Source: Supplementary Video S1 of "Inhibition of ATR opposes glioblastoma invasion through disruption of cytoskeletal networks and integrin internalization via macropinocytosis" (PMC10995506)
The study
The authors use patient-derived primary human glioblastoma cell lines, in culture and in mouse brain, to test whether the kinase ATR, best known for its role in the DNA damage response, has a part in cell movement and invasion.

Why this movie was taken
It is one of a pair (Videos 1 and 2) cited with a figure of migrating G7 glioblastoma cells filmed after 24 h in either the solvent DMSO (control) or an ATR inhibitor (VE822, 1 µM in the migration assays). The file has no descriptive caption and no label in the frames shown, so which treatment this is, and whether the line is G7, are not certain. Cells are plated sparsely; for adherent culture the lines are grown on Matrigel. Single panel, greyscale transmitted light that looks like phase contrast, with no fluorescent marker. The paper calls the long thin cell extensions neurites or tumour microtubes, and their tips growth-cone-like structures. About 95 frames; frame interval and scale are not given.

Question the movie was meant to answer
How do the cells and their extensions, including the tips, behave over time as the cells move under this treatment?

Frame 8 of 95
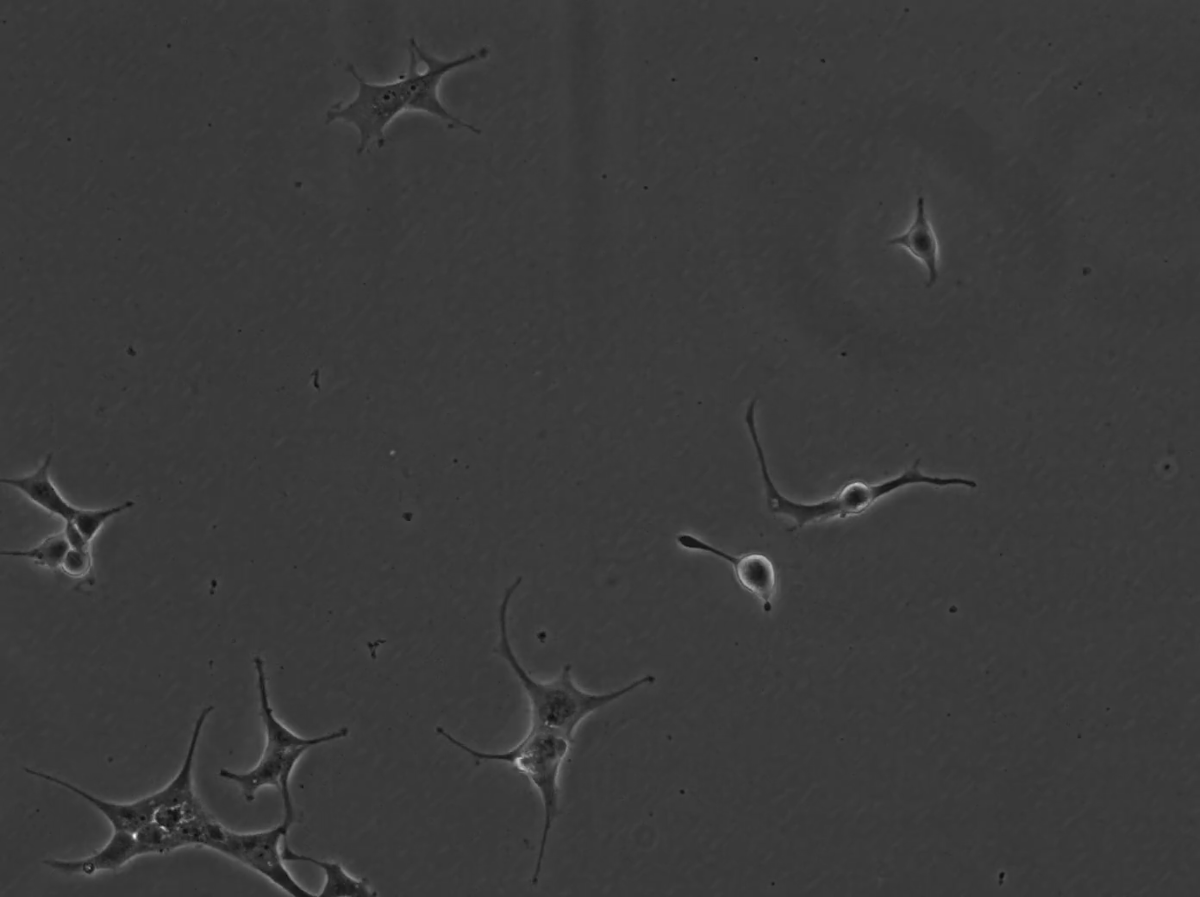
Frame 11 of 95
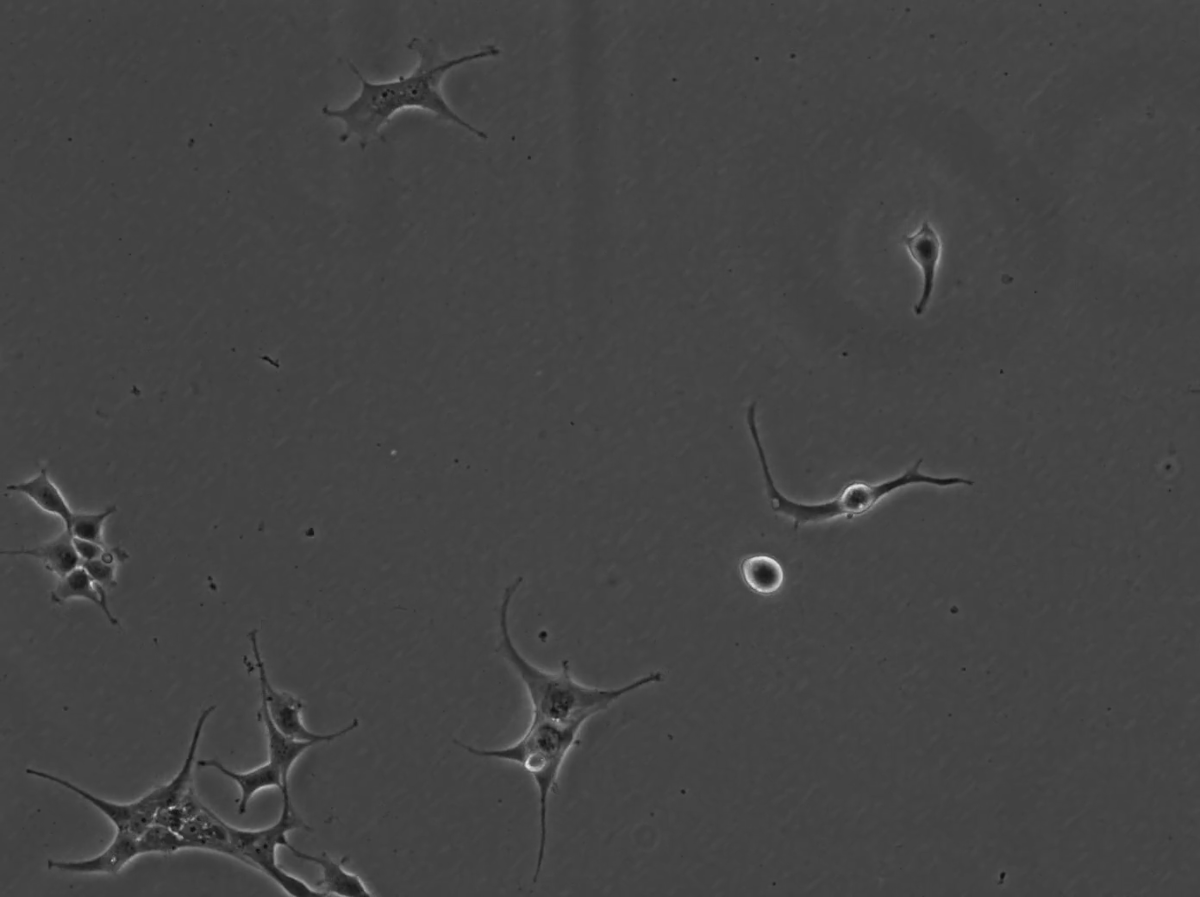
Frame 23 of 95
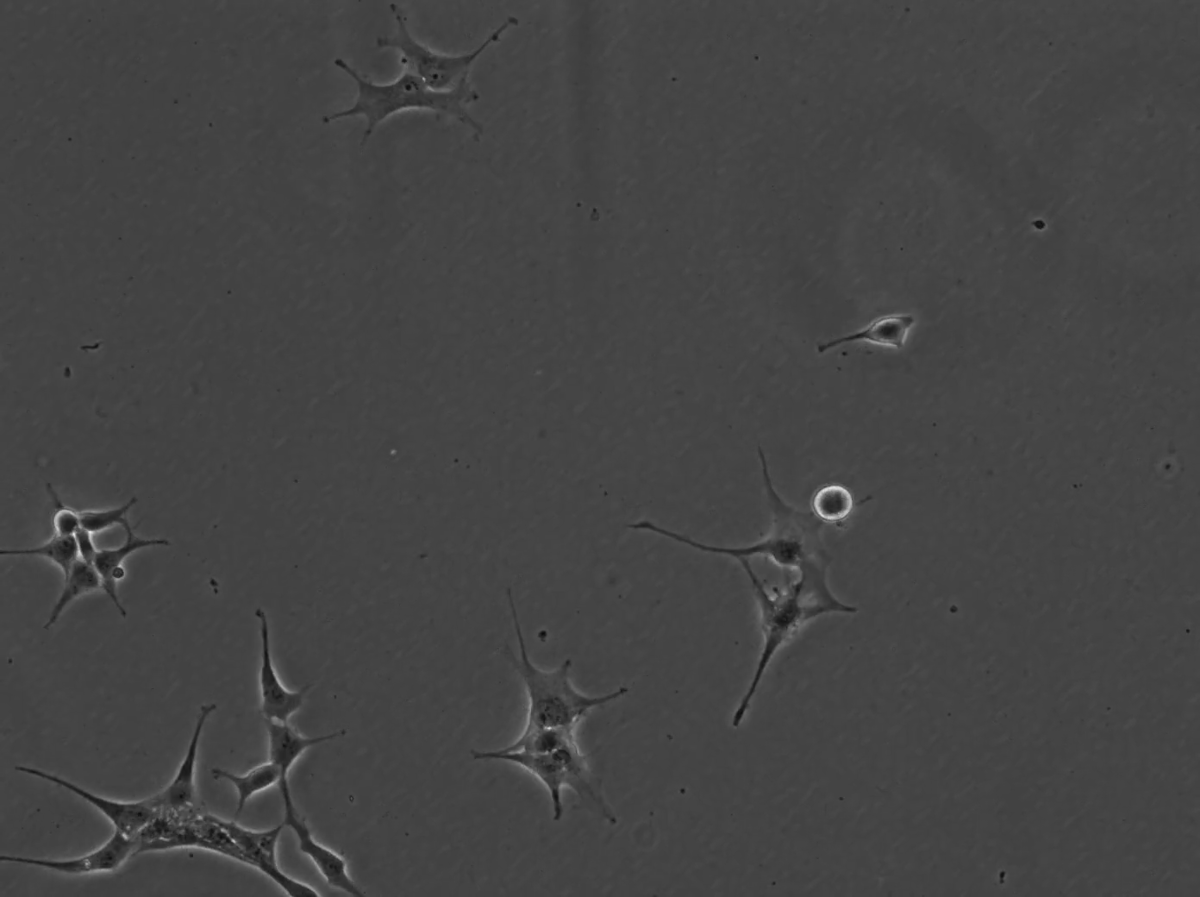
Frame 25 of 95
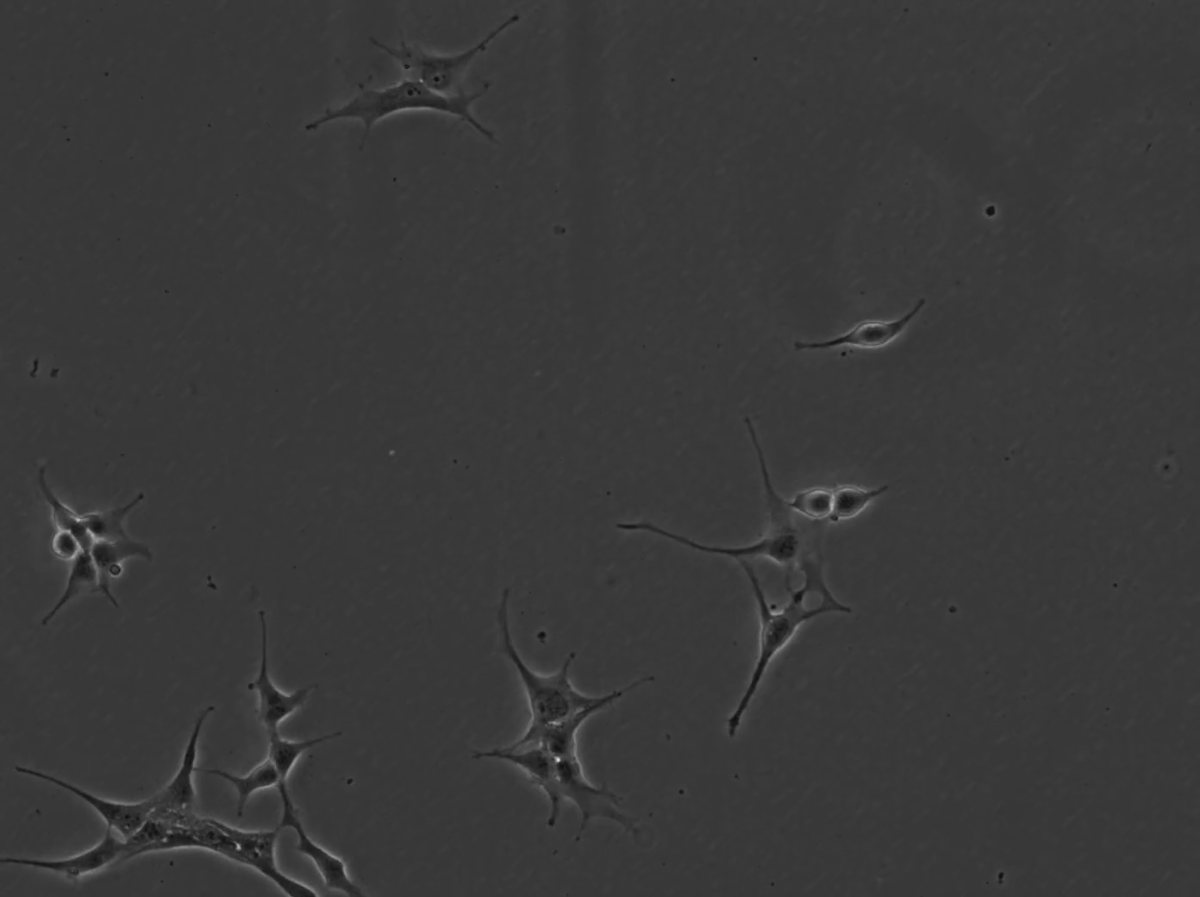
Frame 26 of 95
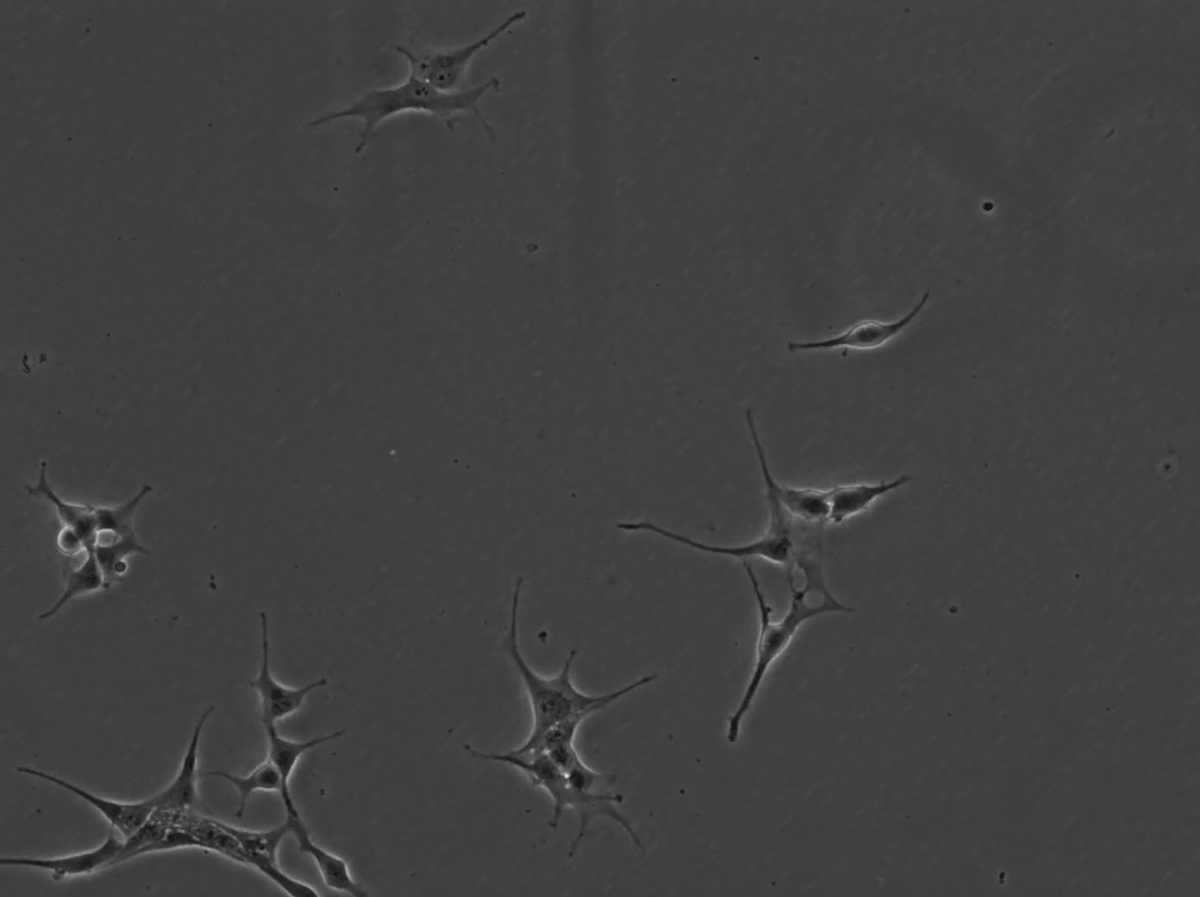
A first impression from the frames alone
One point on the matrix seems to hold a bend or side spike in the mother, then in her daughter, then in the daughter's tether. Frames: at about 8-17 the mother's arm has a small kink with a spike part-way along. She becomes a sphere by 21 and divides by 25. At about 33-35 the outer daughter has a side spike at almost the same place. From about 46 to 95 her trailing process bends sharply there, and the bend does not shift or straighten although the body pulls far outward. Inference: a local adhesion or matrix patch survives mitotic rounding and later pins the shaft, so extensions may be held at mid-shaft as well as at their tips. A fixed irregularity in the Matrigel would explain it too.

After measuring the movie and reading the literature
Daughter cells regrow along the mother's old arms
In one control movie of glioblastoma cells, all five measured arms of two well-separated dividing cells were later re-occupied along nearly the same lines, one of them by a neighbouring cell, and one daughter's stretched tail then kept the inherited bend for about half a day; this fits the known footprint memory of dividing cells rather than one special anchor point, though arms in a crowded cluster mostly did not follow the rule.

What could not be tested comes first: there is no adhesion, membrane or matrix marker and no cutting experiment, so cause is inferred. A search for a fibre along the vacated bend found none at the 1% level (score at 3.3% of blank ground), although lines two to three grey levels deep would usually have been found.

When an attached cell divides it usually lets go, rounds up, splits and spreads again. The first reader noticed that a glioblastoma mother, her daughter and the daughter's trailing tail all bend at one place, and proposed one adhesion point that survives division.

The observation holds, in one lineage. Debris shows no drift beyond about 1-3 pixels. The mother's arm bends at (909,478), disappears as she rounds up, and the daughter's first arm and later tether bend at (908,477) and (908,478), within about a micrometre. The daughter's body then travels nearly 200 micrometres, yet the tether's path hardly changes. The side spike matches only to 4-8 pixels, and the bend is a gentle 25-30 degrees.

The interpretation changes when other arms are counted. In two isolated divisions, five of five arms were re-occupied, with peak overlaps of 0.93-1.00 against rotated controls of 0.35-0.59. So whole arm lines come back, not a single point. One of the five was taken by a neighbour, not by the mother's own daughters, beginning while she was still round. That favours something on the substrate over memory inside the cell, but the neighbour was already touching her, and their earlier kinship is unknown.

There are counts against. In a crowded cluster, zero of two arms of one division beat the controls; in the other, two of three overlap but seem to have stayed in place while the cell was round, and the third was lost. One isolated arm was regained and then partly lost. The claim is therefore limited to two well-separated cells in one movie. Matrigel grooves too thin to see remain possible.

The paper uses this movie for retraction at neurite tips. Fig 4A shows frames 75-78 with the bent tether in view and no comment; Figs 2, 3 and S4 do not address it. The inhibitor movie offered no clean division to test.

Footprint memory is known: daughters respread along retraction fibres into the mother's outline (PMC7614879), and cancer cells follow fibroblast tracks (PMC10431708). What remains new is small: a glioblastoma example, one takeover by a neighbour, and one tether holding an inherited bend for about half a day.

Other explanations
1) One discrete adhesion point survives mitosis and later pins the shaft (first reader). For: spike and bend near one place, tether held. Against: the whole arm is retraced, daughter bent before her spike appears, spike 4-8 px off, four other arms also re-occupied. Needs adhesion imaging and laser cuts, not possible here. About 10%.
2) Pre-existing Matrigel groove or lump. For: a different cell follows the left line; the bend is fixed. Against: nothing above background at the bend while it is empty; several arms of two cells would each need a groove. Needs uniform matrix. About 12%, not excluded, as thin matrix is invisible in phase contrast.
3) Intracellular polarity memory. Against: a cell outside that division takes the left arm. Under 5%.
4) Drift, static pattern, repeated frames. Excluded by debris and by the arm's absence at f20-25.
5) Chance overlap. Against for A right: 1.00 vs control max 0.45. Weaker for short straight arms, where controls reach 0.59-0.85.
6) Slack tether keeping its shape without attachment. Against: about 190-200 um of body travel without straightening; not formally excluded without a cut.
7) Contact guidance by the neighbour's own membrane (left arm only): its protrusions already touched the mother's base before she rounded, so direct contact, not a left-behind track, may have guided it. Not excluded.

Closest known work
NEAREST: PMC7614879 (opened, passages; Ganguli 2023) states that retraction fibres are a memory of interphase shape and that daughters respread along them to re-occupy the mother's footprint, citing earlier work, and measures it by Jaccard similarity in MCF10A; Ras weakens it. Same: daughters retrace the mother's outline. Differs: epithelial cells, no long neurite-like arms, no use by a neighbouring cell, no later tether.
PMC10431708 (opened, passages): cancer cells follow integrin-anchored membrane tracks derived from fibroblast retraction fibres; closest to the neighbour's takeover, but a different cell pair and not around mitosis.
PMC7619237 (opened, passages): isomorphic divisions keep interphase shape through mitosis; here the isolated cells round fully.
Seen only as search openings: PMC8257581, PMC10104879, PMC9106588, PMC4167701.
LEFT AS NEW: glioblastoma cells with long arms, one takeover by a neighbour, one inherited bend held in a tether for about half a day. One glioblastoma search showed no such report among its hits.

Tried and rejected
Phase-correlation drift was dominated by static dust, so stuck debris was used. Apex fits at f29-43 are unreliable as the body passes. The spike detector caught floating dirt in f8, f14 and f16. The first fibre test used a noisy null that crossed cells; repeated on blank ground with injected lines it is sensitive to about 2-3 grey levels and still found nothing at the 1% level. Pooled overlap for B mixed in a neighbour's arm, so it was replaced by per-arm values. The claim that all dividing cells retrace was rejected: cluster C 0 of 2 arms, cluster D not informative. 'Non-kin' was dropped because the two cells' ancestry before frame 1 is unknown. S2 sphere detection gave persistent rounded bodies, not clean divisions.

